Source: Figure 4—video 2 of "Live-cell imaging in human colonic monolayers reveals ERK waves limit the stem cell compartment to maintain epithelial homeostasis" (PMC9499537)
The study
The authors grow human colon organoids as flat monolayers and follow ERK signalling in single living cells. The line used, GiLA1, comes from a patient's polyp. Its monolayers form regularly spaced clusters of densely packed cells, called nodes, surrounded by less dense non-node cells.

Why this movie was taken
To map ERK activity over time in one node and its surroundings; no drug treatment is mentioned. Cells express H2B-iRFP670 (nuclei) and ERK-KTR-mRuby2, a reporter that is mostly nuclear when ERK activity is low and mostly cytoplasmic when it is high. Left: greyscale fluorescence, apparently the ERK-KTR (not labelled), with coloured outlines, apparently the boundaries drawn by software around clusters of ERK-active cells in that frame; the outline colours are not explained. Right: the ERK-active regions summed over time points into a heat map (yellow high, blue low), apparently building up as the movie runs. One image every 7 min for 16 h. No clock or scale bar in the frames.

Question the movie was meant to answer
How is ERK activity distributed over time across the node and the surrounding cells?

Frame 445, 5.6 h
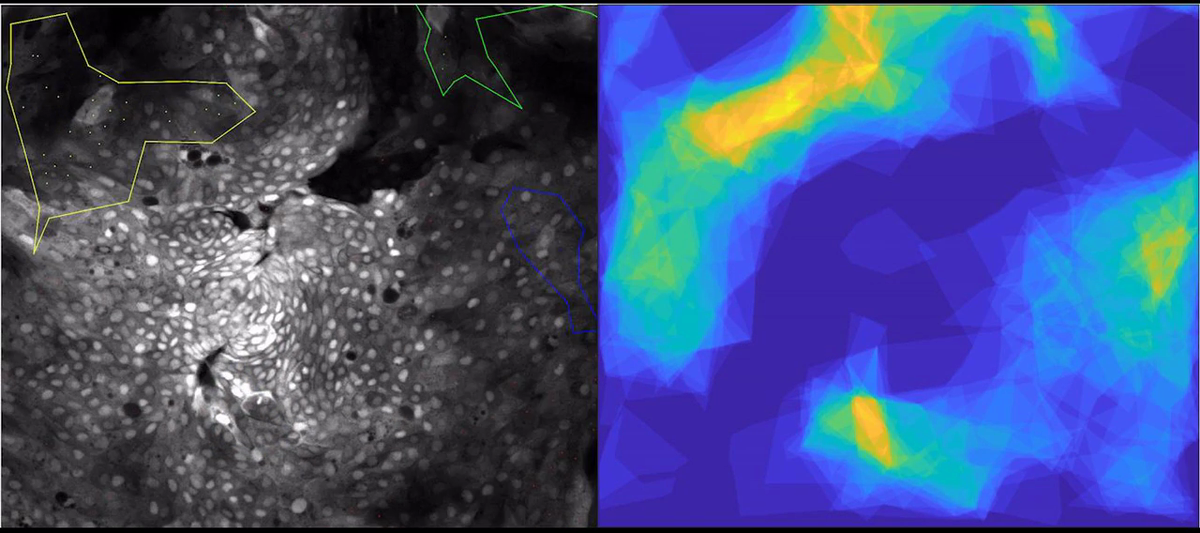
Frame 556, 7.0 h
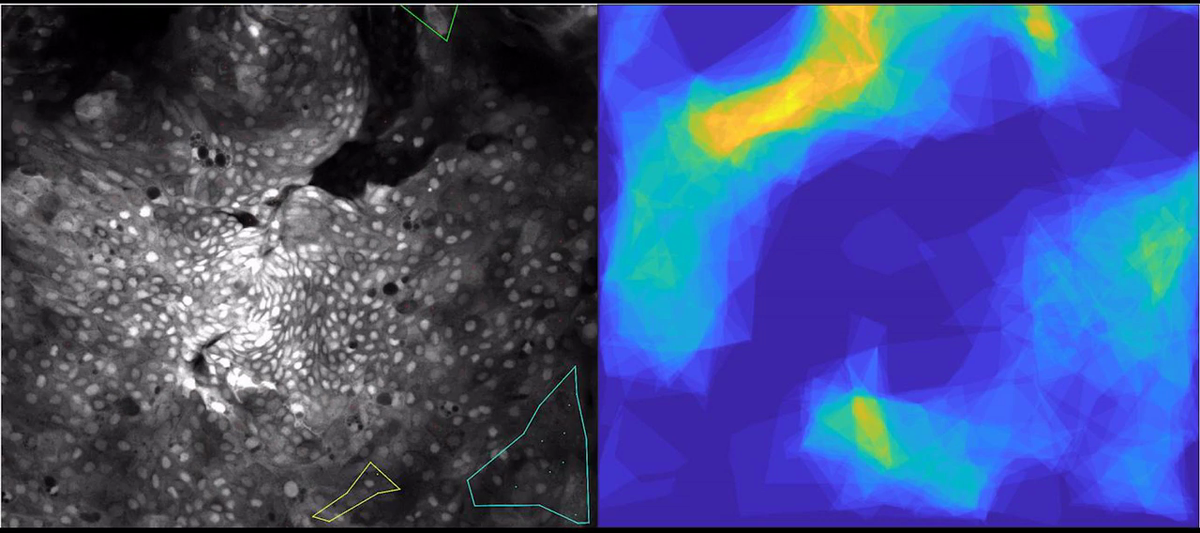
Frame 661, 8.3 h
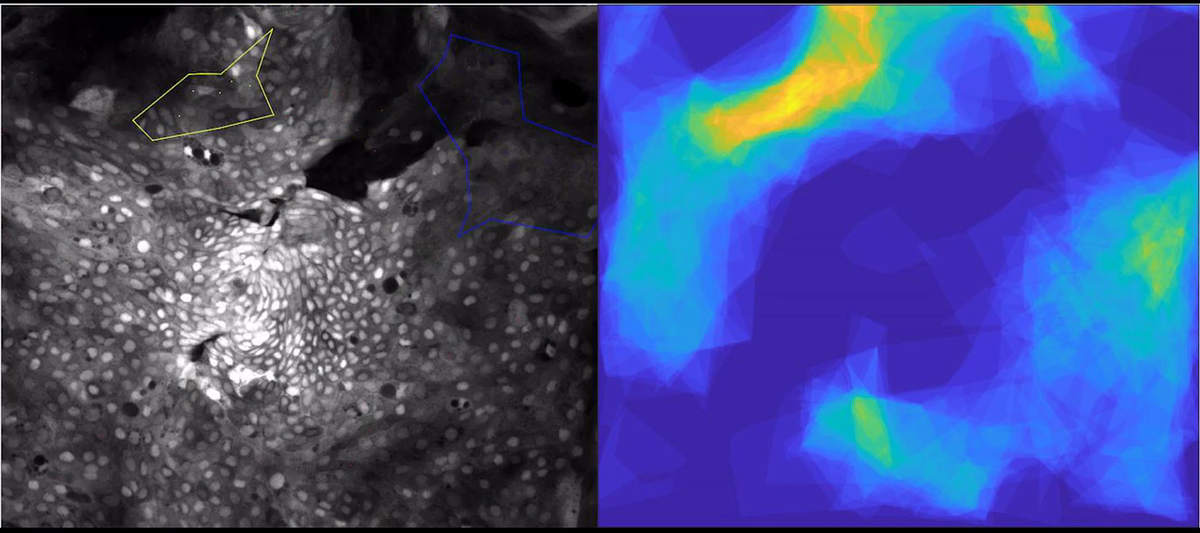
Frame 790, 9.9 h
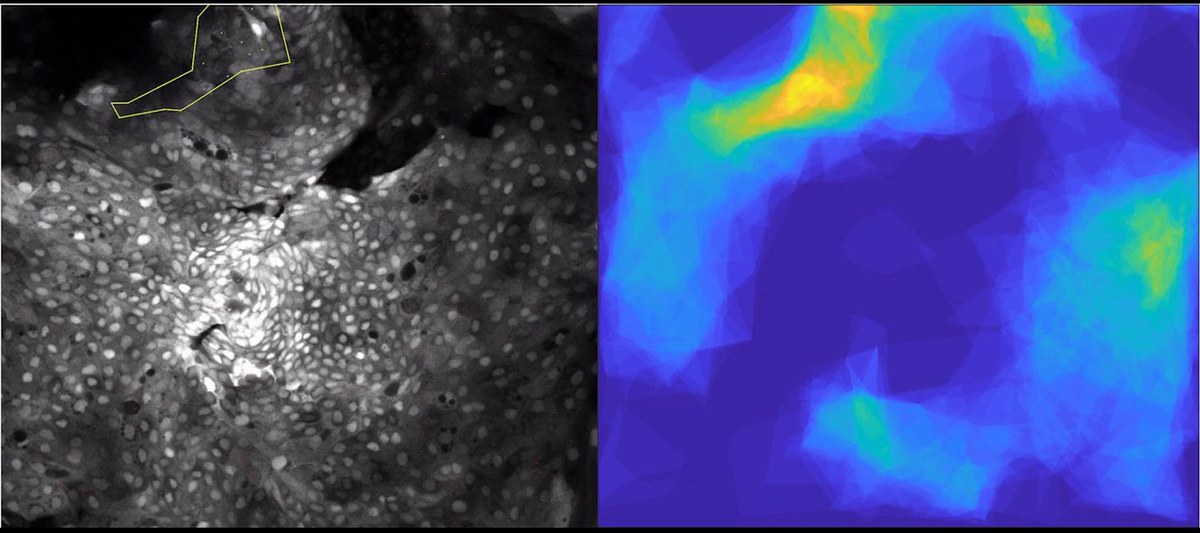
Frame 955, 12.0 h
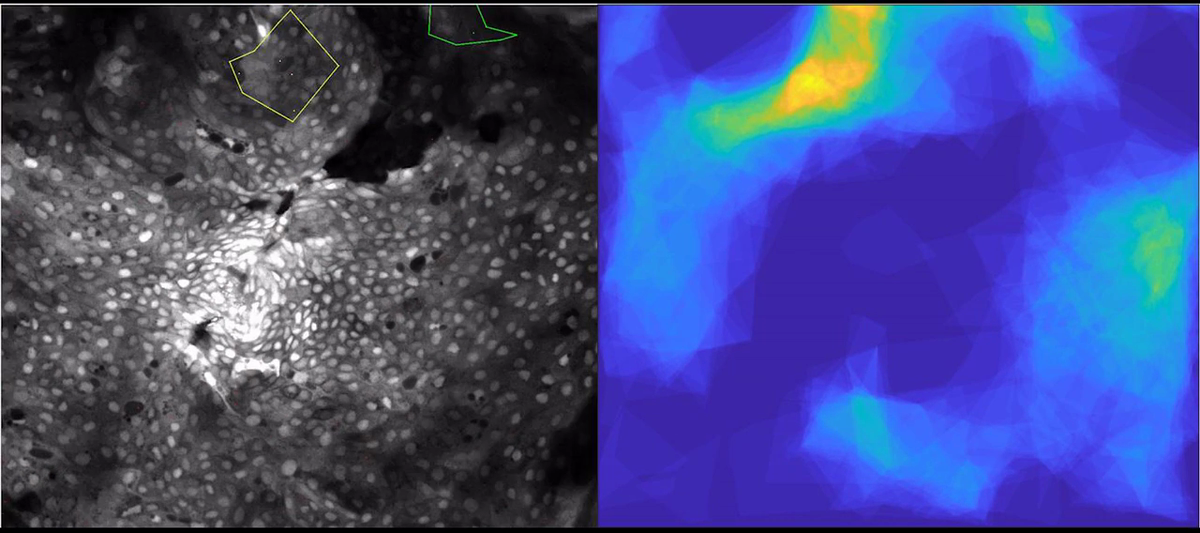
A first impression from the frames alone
An ERK wave reaches the gap and activity then returns down the same tissue. Frames and notes: activity climbs the right side from 7.0 h, lies beside and beyond the gap by 8.3 h, is below it by 8.6 to 8.7 h and fills the right side by 9.1 h. Cells beside the gap keep reporter in the cytoplasm until about 8.7 h, bridging the two passes. Established knowledge: waves in excitable media usually die at a barrier because the tissue behind is refractory. Inference: prolonged activity at the gap edge may outlast the refractory period of its neighbours and re-excite them, giving an echo or re-entry. An independent second trigger near the gap is the main alternative.

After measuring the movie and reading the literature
Second ERK pulse follows a transient tissue hole
Beside a gap in a human colon cell sheet, a pulse of ERK signalling climbs the right side and about 1.5 hours later a second pulse occupies the same tissue; a round hole opens briefly in the sheet between the two, so the second pulse need not be an echo of the first, but its cause is untested.

What could not be tested comes first. Neither an echo nor a separate trigger can be proved from this movie: the field stops at the right edge, the H2B version of the same field stops short of the hole, no refractory time was measured, and there is one event.

What is seen. Cells with active ERK export the reporter, so an active patch loses its bright nuclei. On the right this happens twice. The first pulse enters from the lower right at about 7.1 h and reaches tissue below the gap by about 7.5 h; lower tissue recovers, and a second pulse occupies it from about 8.5 to 9.2 h, on the right edge in roughly top-to-bottom order. Visible nuclei, a contrast measure that masks the outlines, and cytoplasm/nucleus ratios all show two pulses.

Where the reader overreached. The path is only partly a reversal: the first pulse moves mainly leftward, and the second's direction changes with the fit. In the left strip, cells at y 410-480 (7 of 8 responding) fire at 8.40 h, before those at y 340-375 at 8.75 h (4 of 4), so no single front descends from the gap. Bridging holds in part: a ring 70-110 px from the apex never returns to baseline, in the reader's favour, but activity nearest the apex dips at 8.03 h and a patch beyond the gap recovers and re-fires. The median of eight tracked left-edge cells shows one pulse.

What was missed. Between 7.91 and 8.03 h a sharp black hole appears near (568,92) and closes by 8.48 h. Second-pulse rises come later farther away, at about 6 micrometres/min, near the 4.7 reported for apoptotic waves. Against it: one ring is out of order, nearby cells were active before the hole, it grew from a dim patch, and only 1 of 7 right-side pulses has such a hole. Pulses recur here every 1.4 to 3.2 h anyway, so coincidence is quite possible. A rounded cell at (516,315) is not the first site of the second pulse; a bright body at (453,347) is a mitosis.

The paper shows this field only as a summed map. Repeated waves at wound edges are known. I judge a separate trigger about 75% likely, the hole 40% and another source 35%; re-entry about 17%. Interest is low to modest.

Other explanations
(1) Source beyond the right edge or another unseen trigger, about 35%. For: pass 1 came from the lower right; right-edge onsets at y 240-340 are nearly together; left-strip order. Against: broad increase of onset with distance from the apex.
(2) True re-entry at the gap edge, about 17%. For: the 70-110 px ring never falls to baseline; lower tissue had recovered; some downward order on the right. Against: patch beyond the gap recovers and re-fires; 8 tracked left-edge cells show a single pulse, duration 0.58-0.88 h against mostly 0.47-0.64 h lower down (up to 1.17 h); repeated pulsing is usual here: peaks at 0.71, 2.59, 4.24, 7.41, 8.94, 10.35, 13.18 h, intervals 1.4-3.2 h. Refractory time was not measured, so this is not excluded.
(3) Apoptosis inside the lower right tissue, about 6%. A rounded cell at (516,315) becomes lobed at 8.40 h with a dark void at 8.48-8.66 h; division or death cannot be told without H2B. It is not where the second pulse first appears, though it could have added to it. The bright body at (453,347) is a mitosis: condensed plate 8.40-8.63 h, two daughters by 8.98 h.
(4) Artefact of drawn outlines, about 2%: an independent contrast measure and H2B-based C/N both show two pulses.

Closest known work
Nearest opened: PMC4337632 (passages): repetitive ERK waves parallel to a wound edge in mouse skin, 1.4 micrometres/min. Same: repeated waves at an epithelial edge. Differs: a made wound, in vivo, slower. PMC9499537 (source, opened): outward waves from apoptotic cells in this tissue; no return or hole. PMC11308913 (passages): radial apoptotic and directional wound-edge waves in MCF10A. PMC8548211 (search abstract only): EGFR ligands carry ERK waves. A search for ERK re-entry in epithelia returned mainly cardiac re-entry, no epithelial ERK echo, a limited search. Left as new: one instance of a second pulse in the same tissue after a spontaneous, self-closing hole in a colon monolayer; no established mechanism.

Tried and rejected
Point-source against plane fits did not discriminate; source positions ran to search limits or changed with threshold, and pass-2 direction changed with method. A whole-movie scan for transient dark areas mostly found dim edge regions and moving gaps, and did not itself list the hole at its centre, so it gives no rate of holes followed by waves. Dark patches at 13.1 h (upper left) and 2.8 h (upper right) were viewed and are diffuse, not sharp holes. Coloured-mark counts include outline fragments and are not used as cell counts. Thresholded onsets above y 200 are unreliable because cells there were partly active throughout. The body at (453,347), first suspected to be dying, was dividing.

